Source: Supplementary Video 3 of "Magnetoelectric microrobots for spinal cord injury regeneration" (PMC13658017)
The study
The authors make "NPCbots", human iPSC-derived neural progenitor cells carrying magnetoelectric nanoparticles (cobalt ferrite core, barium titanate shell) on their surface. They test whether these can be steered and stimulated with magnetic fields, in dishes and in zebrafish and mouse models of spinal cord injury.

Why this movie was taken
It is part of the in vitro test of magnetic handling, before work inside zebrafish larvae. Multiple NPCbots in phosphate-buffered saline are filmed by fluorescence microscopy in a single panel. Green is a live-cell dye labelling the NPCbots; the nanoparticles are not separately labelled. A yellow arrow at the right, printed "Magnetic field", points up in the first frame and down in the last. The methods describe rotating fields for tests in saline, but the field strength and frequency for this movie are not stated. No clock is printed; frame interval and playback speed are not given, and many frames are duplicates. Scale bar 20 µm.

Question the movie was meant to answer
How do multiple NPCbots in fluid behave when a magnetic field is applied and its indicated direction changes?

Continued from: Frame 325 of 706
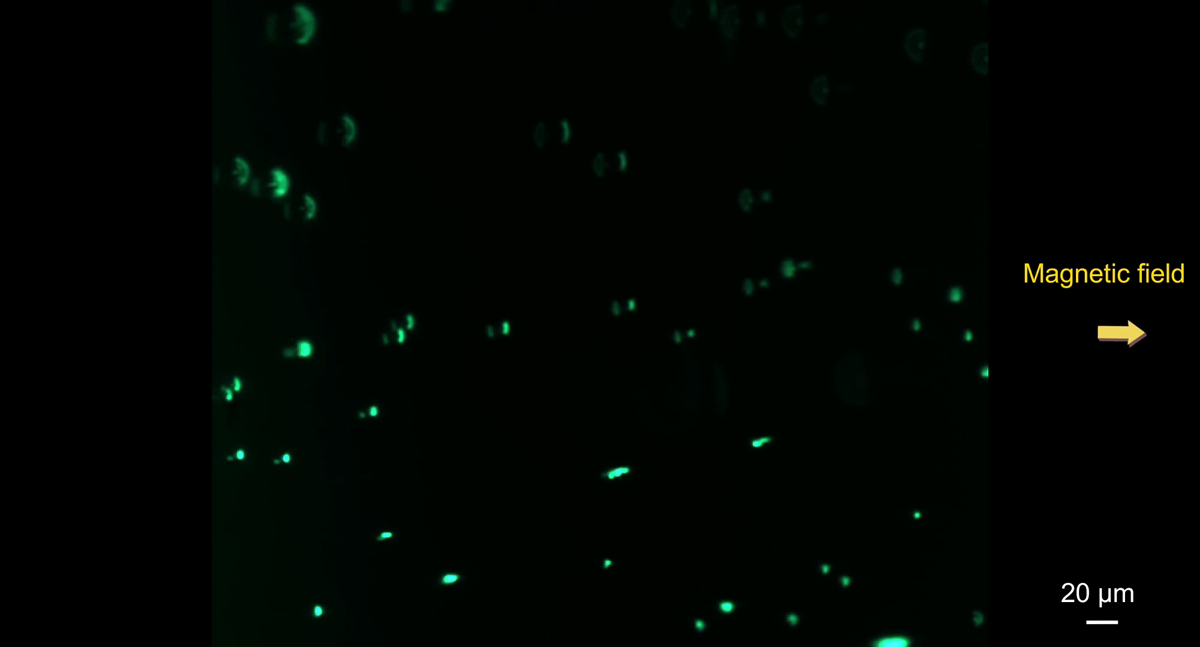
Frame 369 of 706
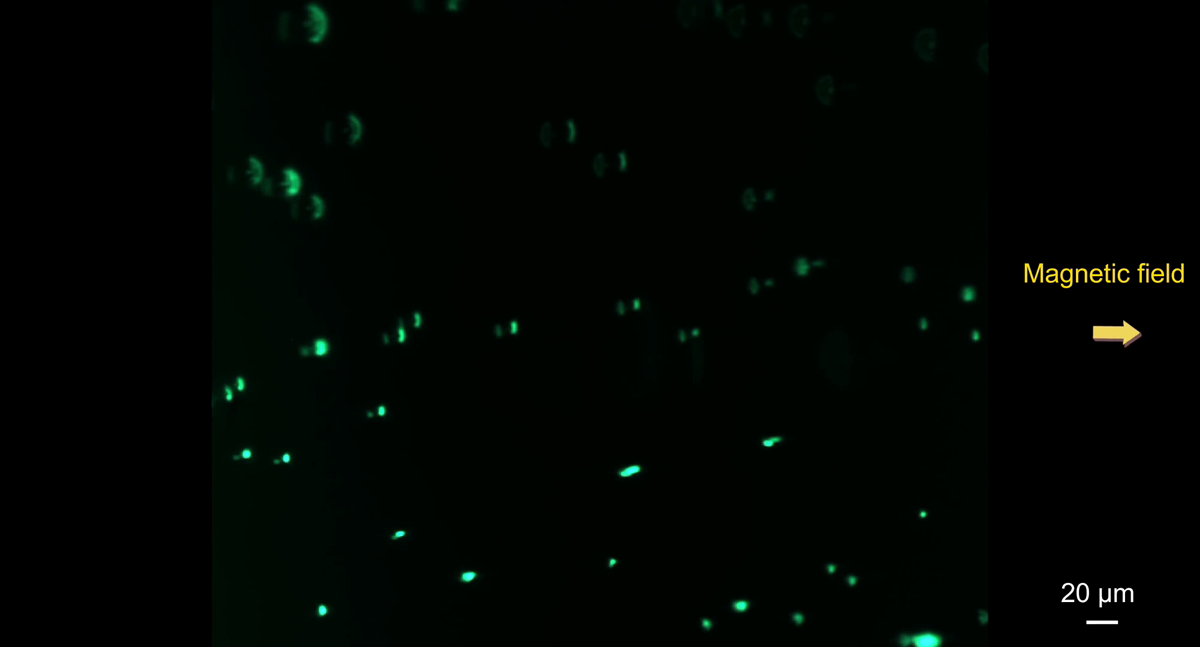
The mobile NPCbots are being carried steadily along the sideways field direction, and their motion has settled: most shift less than 2 µm toward the old heading, with no sign of a common slowdown. The large cluster at the lower edge gains about 20 µm, bright clusters and brightly blurred cells mostly 6-11 µm, and small ones about 3-4 µm, while the stuck cells stay fixed. That ranking again suits unequal cobalt ferrite load and surface adhesion.

The separating pair left of centre opens further, from about 10 to 15 µm between centres, because only the upper cell moves. This supports a weak contact broken by magnetic load on one cell, with the other anchored.

The central cluster stays roughly aligned, though tilted slightly off the arrow, while its outline alternates between longer and shorter. Probably it rocks or spins as it travels, which keeps rolling plausible, but duplicate frames hide any rotation rate. The faint bodies still drift about 16-22 µm obliquely against the arrow, so a separate fluid layer remains likely.

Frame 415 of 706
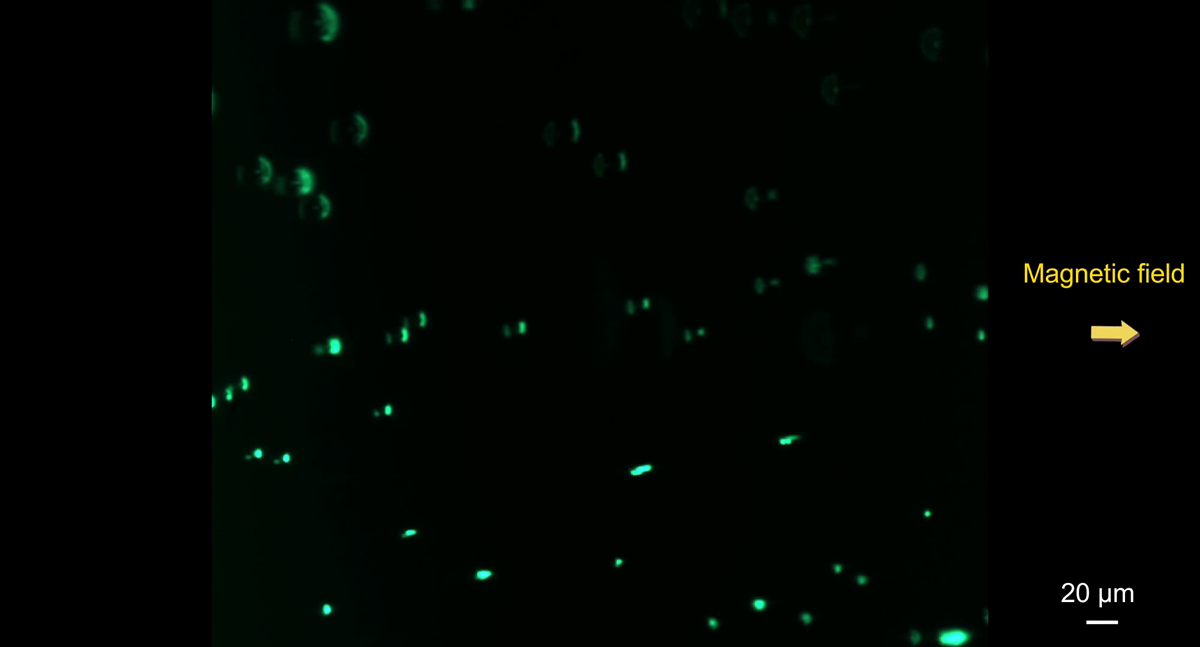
The NPCbots remain in steady transport along the sideways heading, with the load-and-adhesion ranking intact: the large cluster at the lower edge gains about 16 µm, elongated clusters 7-11 µm, brightly blurred cells 4-8 µm and small ones about 3-4 µm. Fresh NPCbots enter at the trailing edge while others near the leading edge approach the limit of view, so the group is passing through rather than gathering.

Near the left edge, a mover closes on a stuck neighbour, from about 26 to 18 µm, and quickens as it does so: it covers about 7 µm in uneven steps after 4 µm in the previous interval of the same number of images. The neighbour is not drawn back. Magnetic attraction between them therefore cannot be excluded, but a small NPCbot far off in the lower right also quickens, so a loosening of surface grip explains both more simply.

In the separated pair left of centre, the lower cell now creeps forward about 2 µm and the gap widens little. My "anchored" was too strong; intermittent surface grip fits better. The left-edge pair still opens by about 2-3 µm because only its upper cell moves.

The faint bodies continue obliquely against the arrow, roughly 18-30 µm. Pulling and rolling remain unresolved.

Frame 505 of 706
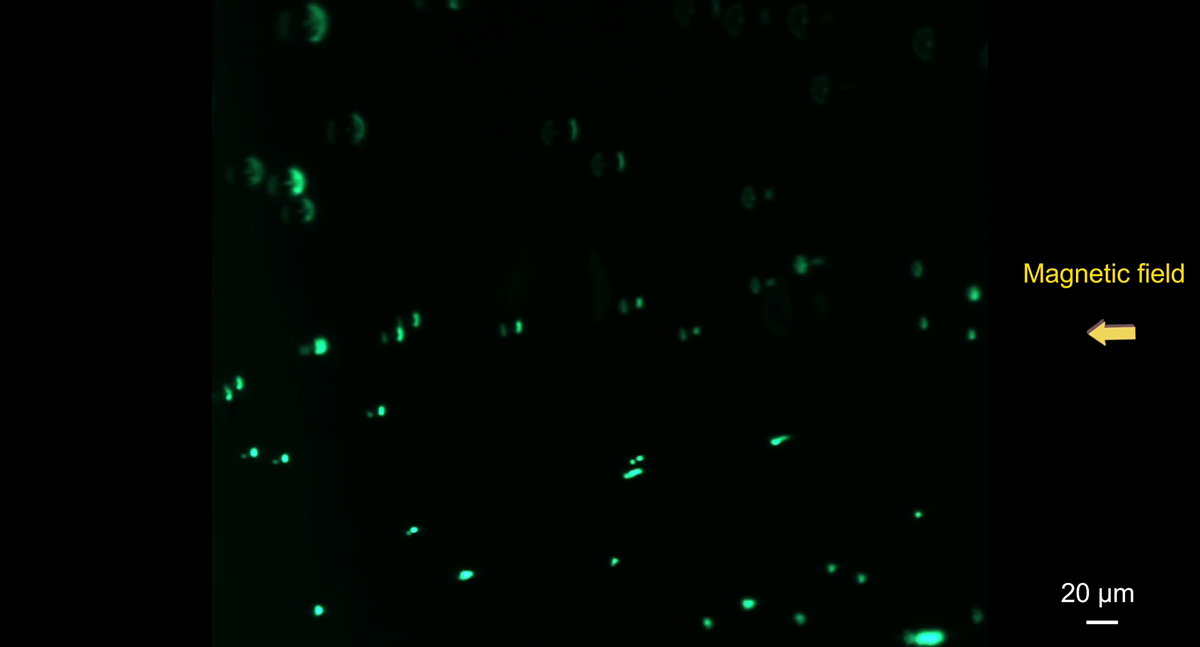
The mobile NPCbots reverse with the field, passing the key test: they finish their last sideways advance, then retrace it steadily. From its furthest point the large lower cluster returns about 25 µm and bright smaller ones about 14-15 µm, while poorly mobile cells barely shift, so the ranking survives reversal. Field-driven propulsion now clearly outweighs any steady flow, though pulling and rolling remain unresolved.

As the arrow flips, several elongated clusters briefly shorten or tilt, and some lengthen again within the next few images. Magnetic torque is probably swinging them around, perhaps out of the focal plane. During this the central cluster splits: two small lobes separate from its long body by about 8 µm. All then take the new heading, but the lobes lag at once, moving about 3 µm while the long body covers about 7 µm. Weak cell-cell contacts probably failed under torque, and the pieces do not rejoin.

At the left edge, the upper cell moves back toward its barely moving neighbour. The faint bodies keep their oblique heading through the reversal, strengthening the case for a separate current.

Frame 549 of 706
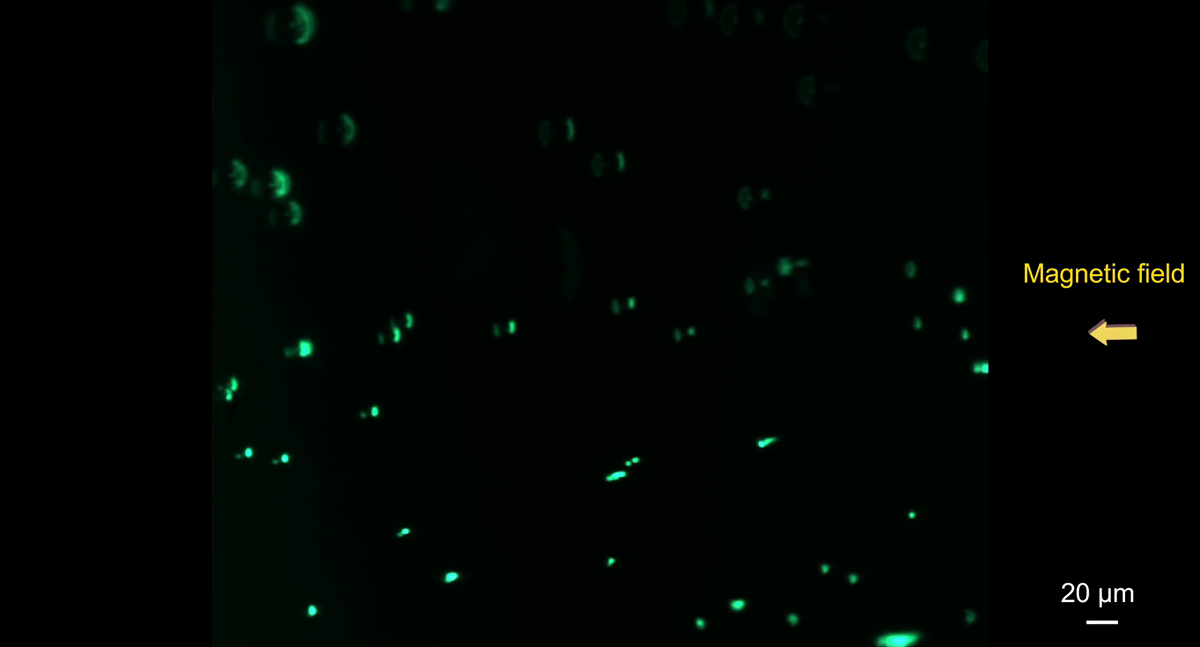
The NPCbots are now in steady transport along the reversed heading, and the broken central cluster offers a near side-by-side comparison: its long body advances about 10 µm while the two small lobes beside it manage 2-3 µm, so the pieces share a heading but not a speed. With nearly the same surroundings, the difference probably reflects more cobalt ferrite on the long body, although its greater size or surface grip on the lobes could also contribute.

The wider ranking holds: the large lower cluster gains about 19 µm, other bright clusters 8-10 µm, many small cells 2-4 µm, and stuck cells none. Both separated pairs on the left close by 1-2 µm because the upper cell returns faster, so their spacing follows unequal mobility rather than clear mutual attraction. Another NPCbot enters from the trailing edge.

A faint body still drifts obliquely, about 20 µm. No clear reorientation accompanies this run, leaving pulling and rolling unresolved.

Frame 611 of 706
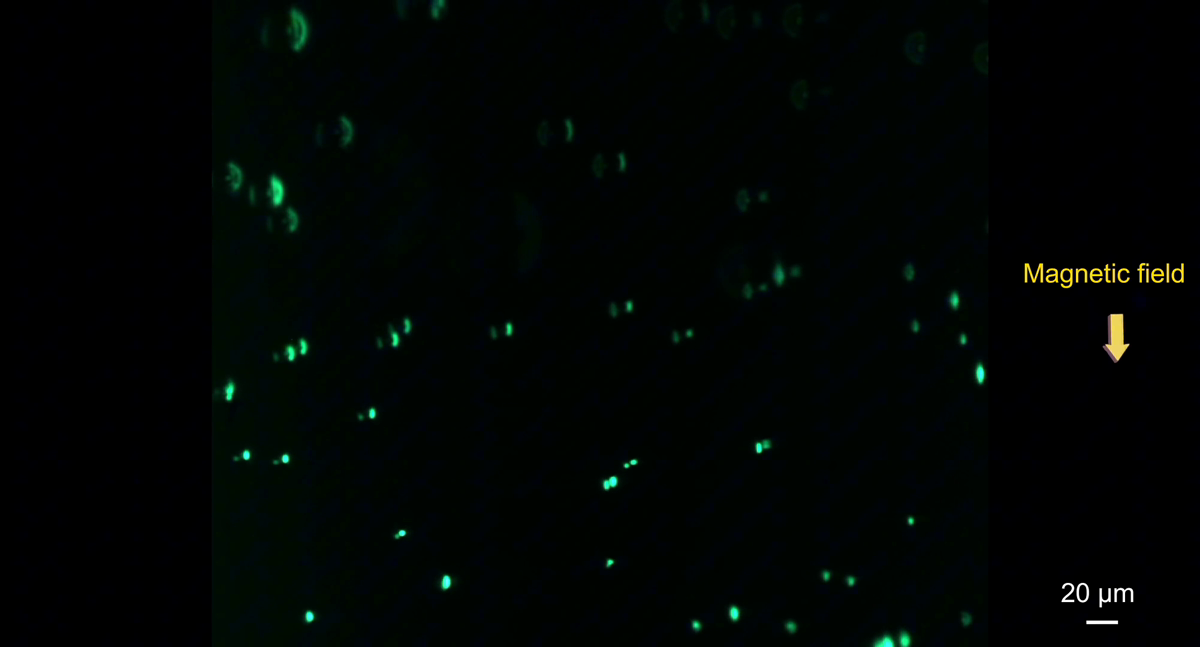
The NPCbots are steered through another quarter-turn, onto the reverse of their very first heading, and again they reorient before their paths change. They finish a sideways step of about 2-4 µm as several clusters already shorten or tilt, just before the arrow turns, so the printed cue probably lags the real field slightly. Travel then nearly halts for one image before the descent begins. The cluster at the right edge swings roughly 90° and then descends; the small cells in the lower right follow by about 2-5 µm, while stuck ones hold.

Clusters fail again under the turn. The bright mover followed since the first heading broadens, then parts into two upright bodies about 7 µm apart, and both almost stop, although the intact body had been among the fastest. So its speed probably depended on the pair staying joined, or its parts have gripped the surface. The large lower cluster also appears to divide, though the image edge hides part of it. The central body and its elongated neighbour become short, two-lobed shapes, the central lobes standing upright side by side again.

Because aligned clusters travel along their long axis, log-like rolling about that axis seems unlikely. In the study's companion saline film, a single NPCbot's dark patch swings back and forth along its heading as it travels, so end-over-end rolling is likelier than a pure pull. A faint body still drifts about 32 µm obliquely, partly against the new arrow.

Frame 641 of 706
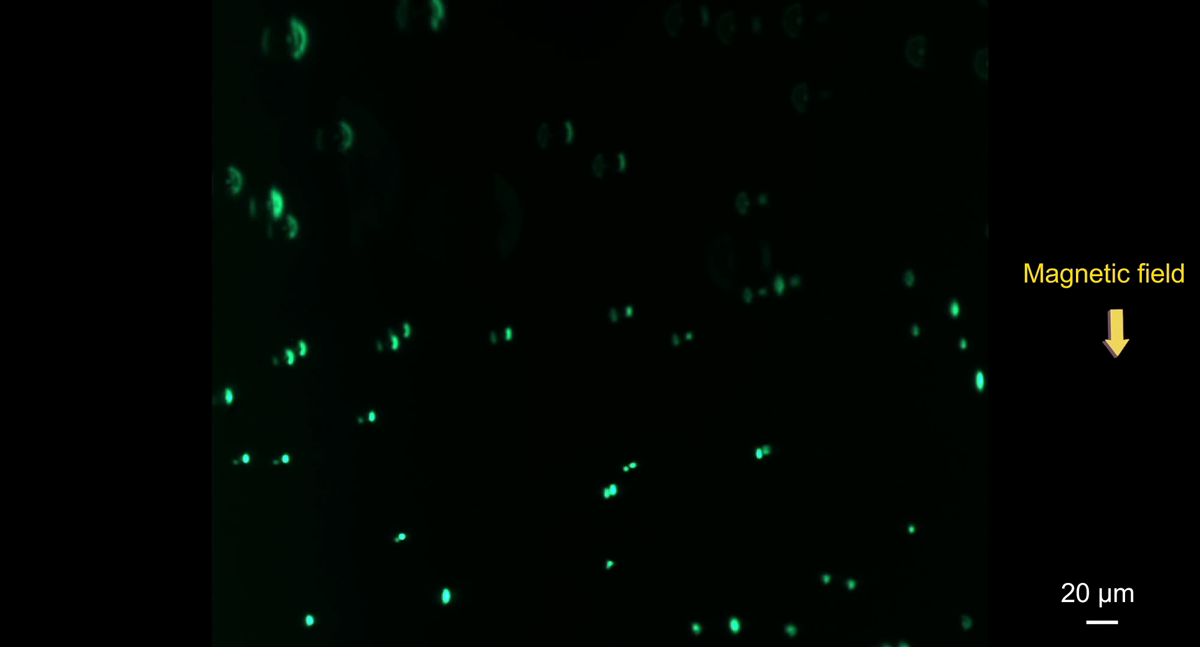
The NPCbots have settled into transport along the newly turned field, the reverse of their first heading, with almost no sideways motion left. They are slower than on that first heading: the typical mobile cell covers about 1.2 µm between images, against about 1.7 µm then. A weak residual current toward the first heading could account for this, as could more surface grip or a different field.

The ranking largely survives: the bright spindle in the lower left and another bright cell near the lower edge advance about 8 µm, the right-edge cluster about 4 µm, and many small cells 1-3 µm. The split halves of the once-fast bright mover are the exception, gaining about 2 µm and nothing.

The left-edge pair rejoins: its mobile upper cell comes down onto the stationary lower one and the two form a single compact body. A cell that travelled freely now rests against its partner, so they probably stick on contact.

The right-edge cluster and the lower-left spindle keep their long axes on the arrow. The central body stays two-lobed and advances about 5-6 µm; its lobes sit side by side, but each stands roughly along the field, so the cluster as a whole need not align for travel. The large lower cluster leaves view, so its apparent division cannot be confirmed. The faint bodies drift about 12-16 µm obliquely against the arrow, still suggesting a separate current.

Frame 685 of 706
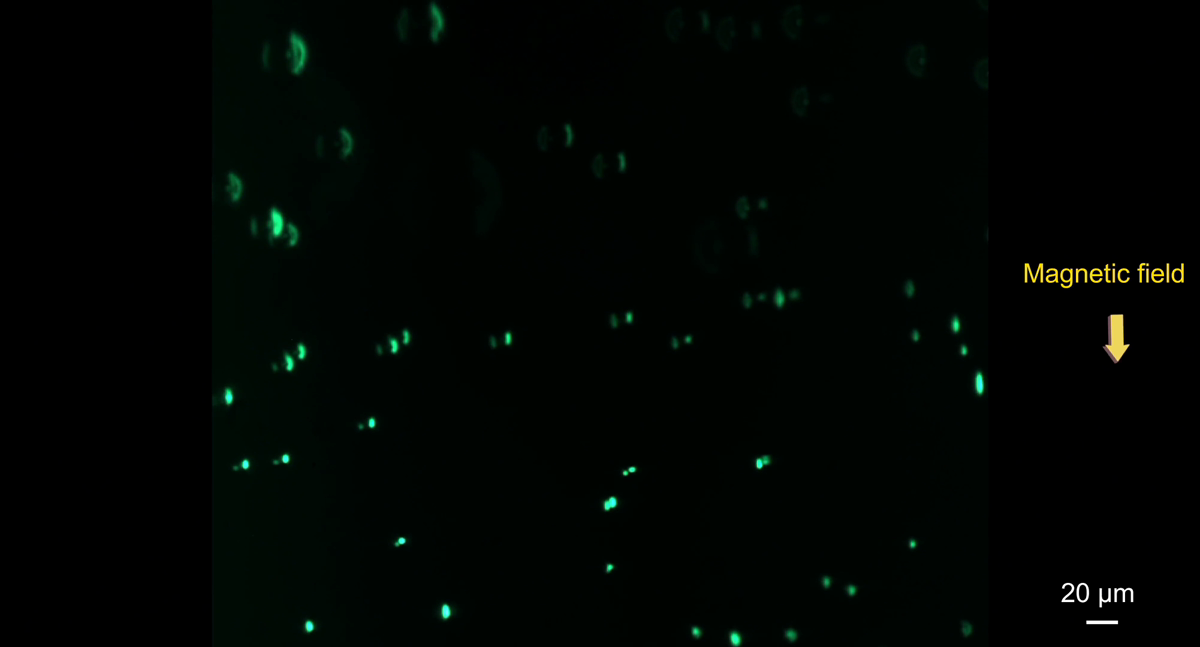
The NPCbots continue steadily along the reversed first heading, but the right-edge cluster almost stops, gaining only 1-2 µm after its earlier 4 µm, while a small cell just behind it covers about 4 µm and another about 50 µm away covers 10 µm. The cluster keeps its long axis on the arrow, so magnetic torque probably still holds it while surface grip resists travel. Alignment and propulsion are therefore separable. Stop-and-go motion appears in small cells too: one near the lower edge holds still for two images and then advances about 2 µm. The central two-lobed body, with its lobes side by side, still advances about 7-8 µm.

Nor does size set mobility: one small cell in the lower right moves about 9-10 µm, much like the lower-left spindle, while others gain 2-4 µm. The two halves of the split bright mover gain about 5 and 2-3 µm, still slower than the intact body had been. The rejoined pair at the left edge does not move at all, so its once-mobile cell is held by its partner. In the upper left, a bright blurred cell advances about 12 µm and closes on a slower neighbour from about 18 to 13 µm, without visible sideways attraction. The faint bodies still drift 13-19 µm obliquely against the arrow. Steering is clear; electrical stimulation remains untested here.

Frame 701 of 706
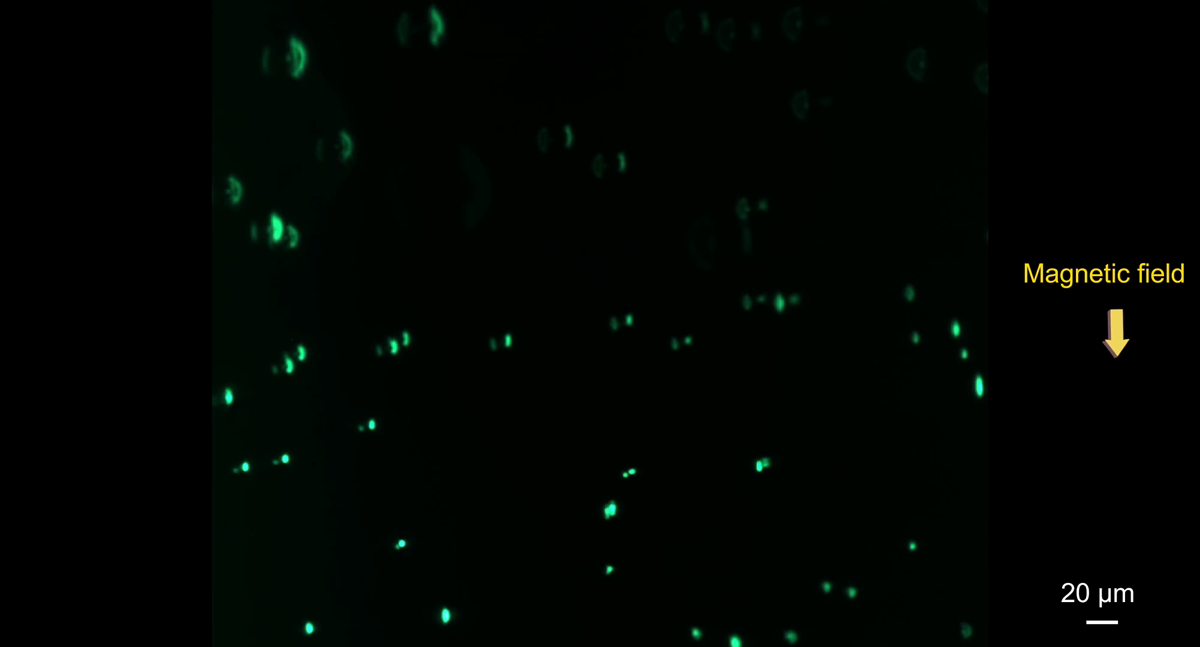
The NPCbots keep moving with the unchanged field, and the cluster at the right edge loosens from its near-stall: it gains about 2 µm, as much as over the whole previous, longer interval, while the faster cell above it covers about 3 µm. Its stall is therefore better read as intermittent surface grip than as permanent anchoring or too little cobalt ferrite. Elsewhere, the lower-left spindle advances about 3 µm and many small cells 1-3 µm, and the rejoined pair at the left edge stays put.

The central body advances about 4 µm as its side-by-side lobes become a more compact, upright shape, probably a small turn toward the field, though focus could contribute. In the upper left, the bright blurred cell gains about 1 µm on its slower neighbour, consistent with unequal mobility alone. The faint bodies still drift obliquely against the arrow.

Overall, these cells share a steerable heading but not a speed. Pulling and rolling cannot be told apart in this movie, although the rolling seen in the companion film makes rolling likelier.

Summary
NPCbots are living neural progenitors moved through their attached particles: magnetic load on the cobalt ferrite passes to the membrane, while saline drag and surface grip resist. There is no clock, so times are frames; the picture refreshes about every 15 frames. From frames 49 to 239 most cells advanced along the first heading, large bright ones usually fastest, while some stayed fixed. The arrow made a quarter-turn at 239; elongated clusters swung onto the new field by 249 and mobile cells travelled sideways from 265 through 429. The arrow reversed at 439, and from 459 cells retraced their paths. It made a second quarter-turn at 571, and from 595 cells moved opposite to their first heading, through 701.

Cells mostly kept their speed ranking across headings (rank correlations about 0.7-0.8), but some stalled and restarted. Aggregates came apart left of centre by 325, at the centre by 445 and in the once-fast bright mover by 579; the left-edge pair opened by 279 and rejoined by 641. A few faint bodies drifted independently throughout, probably in another fluid layer.

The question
Mobile NPCbots travel along the indicated field and redirect together when it turns, but at unequal speeds and without gathering. The evidence is the first heading (49–239), the quarter-turn (239–279), the sideways reversal (439–549) and the final heading (595–701). Retracing after reversal rules out steady flow as the main driver. A weak current may remain, since the typical cell covered about 1.7 µm per image on the first heading and 1.3 µm on its reverse, and the faint bodies drift partly toward the first heading.

The movie answers the question clearly for direction but only partly overall. It lacks a field-free period, particle-free cells and reliable timing, so true speed, response lag and particle dependence remain unmeasured. It cannot by itself separate gradient pulling from surface rolling. In the study's companion saline film a single NPCbot's dark patch swings periodically along its heading, which favours rolling. The movie does not test electrical stimulation, viability after handling or regeneration.

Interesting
1. Joined cells may travel faster than separated ones. The bright mover covered about 3.6 µm per image while whole, but its halves gained only about 0-2 µm per image after 579; the two lobes shed at the centre also lagged. In other work, paired rolling bodies outran single ones under a rotating field (PMC9321327). I am confident of the slowing but not its cause, since lost contact, new adhesion or unequal particle load could each explain it. Label the particles, and compare single cells with defined pairs on adhesive and non-adhesive dishes.

2. Cell contacts break, and can re-form, during steering. Most openings follow a field turn; the left-of-centre body was already stretching along the first heading as its rear end gripped. The left-edge body stayed fixed until the turn freed one cell, which stopped again on rejoining its partner. Contact and adhesion could therefore decide how many cells arrive. Damage and mechanism are unknown. Image membrane and adhesion labels with a viability dye at graded fields.

3. Alignment and travel can uncouple: the right-edge cluster stayed aligned while nearly stalled, and the central body travelled with its lobes side by side, each lobe roughly along the field. Torque and propulsion may be limited by different factors. I am moderately sure, since focus affects outlines. Use fast three-dimensional imaging, varying field gradient, rotation and surface distance separately.

